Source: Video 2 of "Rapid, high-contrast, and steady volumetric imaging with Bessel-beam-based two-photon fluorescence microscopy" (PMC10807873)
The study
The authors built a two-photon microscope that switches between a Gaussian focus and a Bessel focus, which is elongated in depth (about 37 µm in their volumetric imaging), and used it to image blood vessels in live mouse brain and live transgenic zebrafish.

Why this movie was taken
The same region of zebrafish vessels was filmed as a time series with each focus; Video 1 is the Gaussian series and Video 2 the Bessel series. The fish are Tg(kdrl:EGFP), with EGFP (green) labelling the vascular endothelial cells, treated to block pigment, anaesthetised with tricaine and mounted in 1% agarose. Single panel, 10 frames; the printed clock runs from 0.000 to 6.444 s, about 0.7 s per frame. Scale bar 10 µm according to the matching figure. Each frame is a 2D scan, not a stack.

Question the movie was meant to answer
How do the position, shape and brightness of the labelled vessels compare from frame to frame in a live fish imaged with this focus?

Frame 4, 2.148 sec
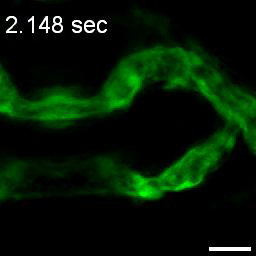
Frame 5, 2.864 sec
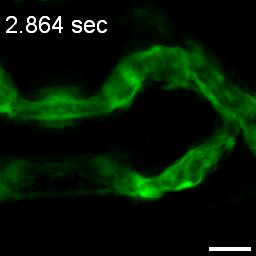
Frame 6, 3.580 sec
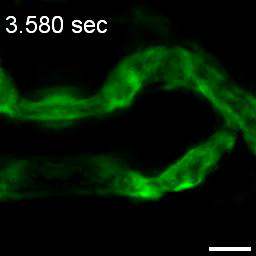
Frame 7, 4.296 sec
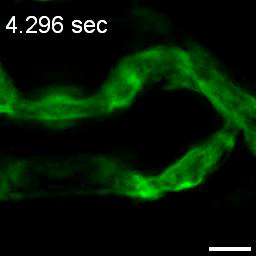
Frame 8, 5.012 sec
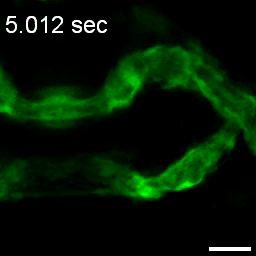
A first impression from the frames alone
The descending limb loses and regains about a tenth of its EGFP signal within one frame interval, at constant calibre. Seen: the limb's mean signal falls about 10% at 2.864 s, stays low at 3.580 s, recovers at 4.296 s, falls again at 5.012 s and regains about 14% by 5.728 s, with width near 8 µm and edges in place. Vessels sharing its scan lines stay steadier, so lamp or laser fluctuation is a poor explanation. Established: EGFP turnover, bleaching or cell migration cannot reverse this fast. Inference: the limb may sit near one end of the elongated focus, so small depth movement or tilt of its wall turns into brightness. Blood cells crossing the light path could also shade it. The observation is firm and its cause open; it also shows that an elongated focus can hold shape while intensity still carries motion.

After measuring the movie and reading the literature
One stretch of a fish vessel flickers, unexplained
In one live fish filmed with a long, needle-like laser focus, one bend of a blood vessel brightens and dims by about a tenth between frames without shifting sideways or changing width, and ten slow frames cannot tell passing blood cells from small movements in depth.

No test of cause was possible: there are no labelled cells, no heart record, no fast frames and no depth stack of this field. What can be shown is where and how much the signal changes.

The descending limb dims twice, in 3 of 10 frames, to 93, 92 and 90% of its mean, and recovers to 104-106%. Its detrended variation is 5.8%, against 0.7-1.5% in four brighter control vessel regions. Eight of ten limb blocks and six of seven apex blocks vary more than 95% of 36 control blocks; with brightness matched, six of ten and three of seven exceed every control. Width stays near 7 µm and the limb does not shift sideways.

The first description needs narrowing. The lower part of the limb carries most of the change, and there the whole width dims together (correlations 0.71-0.87). Over the limb as a whole, uniform gain explains under a third of the pixel change. The apex flickers as well. The left vessel, on shared scan lines, follows in step but at about a tenth of the size, so a small laser component may be present but is not the main cause.

In the Gaussian series of the same region the same stretch is again least steady: 10 of 13 limb and 7 of 9 apex blocks exceed the control range. This is one repeat in the same fish. The whole-width coherence does not repeat.

Two causes remain. Blood cells crossing the light (about 45%) fit brightness changes without sideways movement, and the Gaussian apex, whose texture is stable while brightness varies. Depth motion or tilt (about 30%) fits whole-width dimming, and the fish does move in Gaussian frame 3. The expectation that a Gaussian focus should react more to depth motion does not decide it: the whole limb varies less there, but the upper limb varies more and the apex equally. A heartbeat period was not detectable.

The paper measures only a box on the steady lower limb and plots no intensity over time (Fig. 5); its other figures do not show this field over time. Red-cell flicker in zebrafish is already reported, with Bessel illumination reducing it (PMC6158350). What is left is a small case: in one fish, a vessel stretch whose shape looks steady while its wall signal varies by about a tenth. It is a useful caution for reading intensity, not a demonstrated mechanism.

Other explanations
(a) Small depth motion or tilt of this stretch, the first reader's lead: about 30%. For: whole-width coherent change; the stretch is dim in the Gaussian plane (26 against 70 grey levels), so it probably lies at another depth; the fish can move, since Gaussian frame 3 is displaced mainly in rows 140-160, by up to 4 px. Against: a Gaussian focus (5 µm against 37 µm axial width, Fig. 1b) should respond more, yet the whole limb varies less there (2.7% against 5.8%). That argument is weak: the upper limb varies MORE with the Gaussian (4.7% against 3.5%), the apex equally (2.9% and 2.8%), and the series were taken at different times.
(b) Heartbeat-linked pulsation or flow, aliased: about 15%, overlapping with the others. The best row-timed period, 0.52 s, is not beyond shuffled frames (p=0.12-0.15); low power.
(c) Laser, detector, codec: about 5% as the main cause. The left vessel correlates (0.78) but at roughly a tenth of the amplitude.
(d) Image-difference mismatch: about 5%. The paper does not say whether Video 2 is raw.
(e) Bleaching, EGFP turnover or migration: excluded for the reversals (established knowledge); a slow decline of about 7% exists in the left vessel.

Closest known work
PMC6158350 (opened at passages), nearest: moving red cells in zebrafish larvae cast shadows that make fluorescence flicker, multiplicatively; Bessel illumination cut the affected area from 23.8% to 0.8%. Same: zebrafish, local reversible flicker. Differs: light sheet, neurons, known cells. What is left here: a vessel's own EGFP wall, point-scanned two-photon, cause unproven.
PMC7693336 (opened at passages): large vessels aberrate Gaussian and Bessel two-photon foci; Bessel tolerates axial motion of several microns. Mouse, plasma dye.
PMC13282114 (opened at passages): Bessel two-photon minimises axial-motion artefacts in mouse vessels; no wall-label flicker in the passages read.
PMC10495839 (not opened, listing): capillary stalling with Bessel two-photon.

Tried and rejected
A check failed on a missing module, rerun as a check. Period scan with shuffled frames: nothing significant. Components of the difference maps did not separate limb from controls (0.39 against 0.27-0.53). Autocorrelation in the limb nearly isotropic (0.33-0.40 at 8 px), so neither raster bands nor vessel-aligned streaks. Shift plus gain leaves 65% of the limb's Bessel change unexplained. Strip test: whole-width coherence in Bessel, which counts against a single-cell reading. Positive control: the row test finds the Gaussian frame 3 jump (row correlation down to 0.80, restored to 0.98 by a 4-px shift). Literature searches gave no exact match.

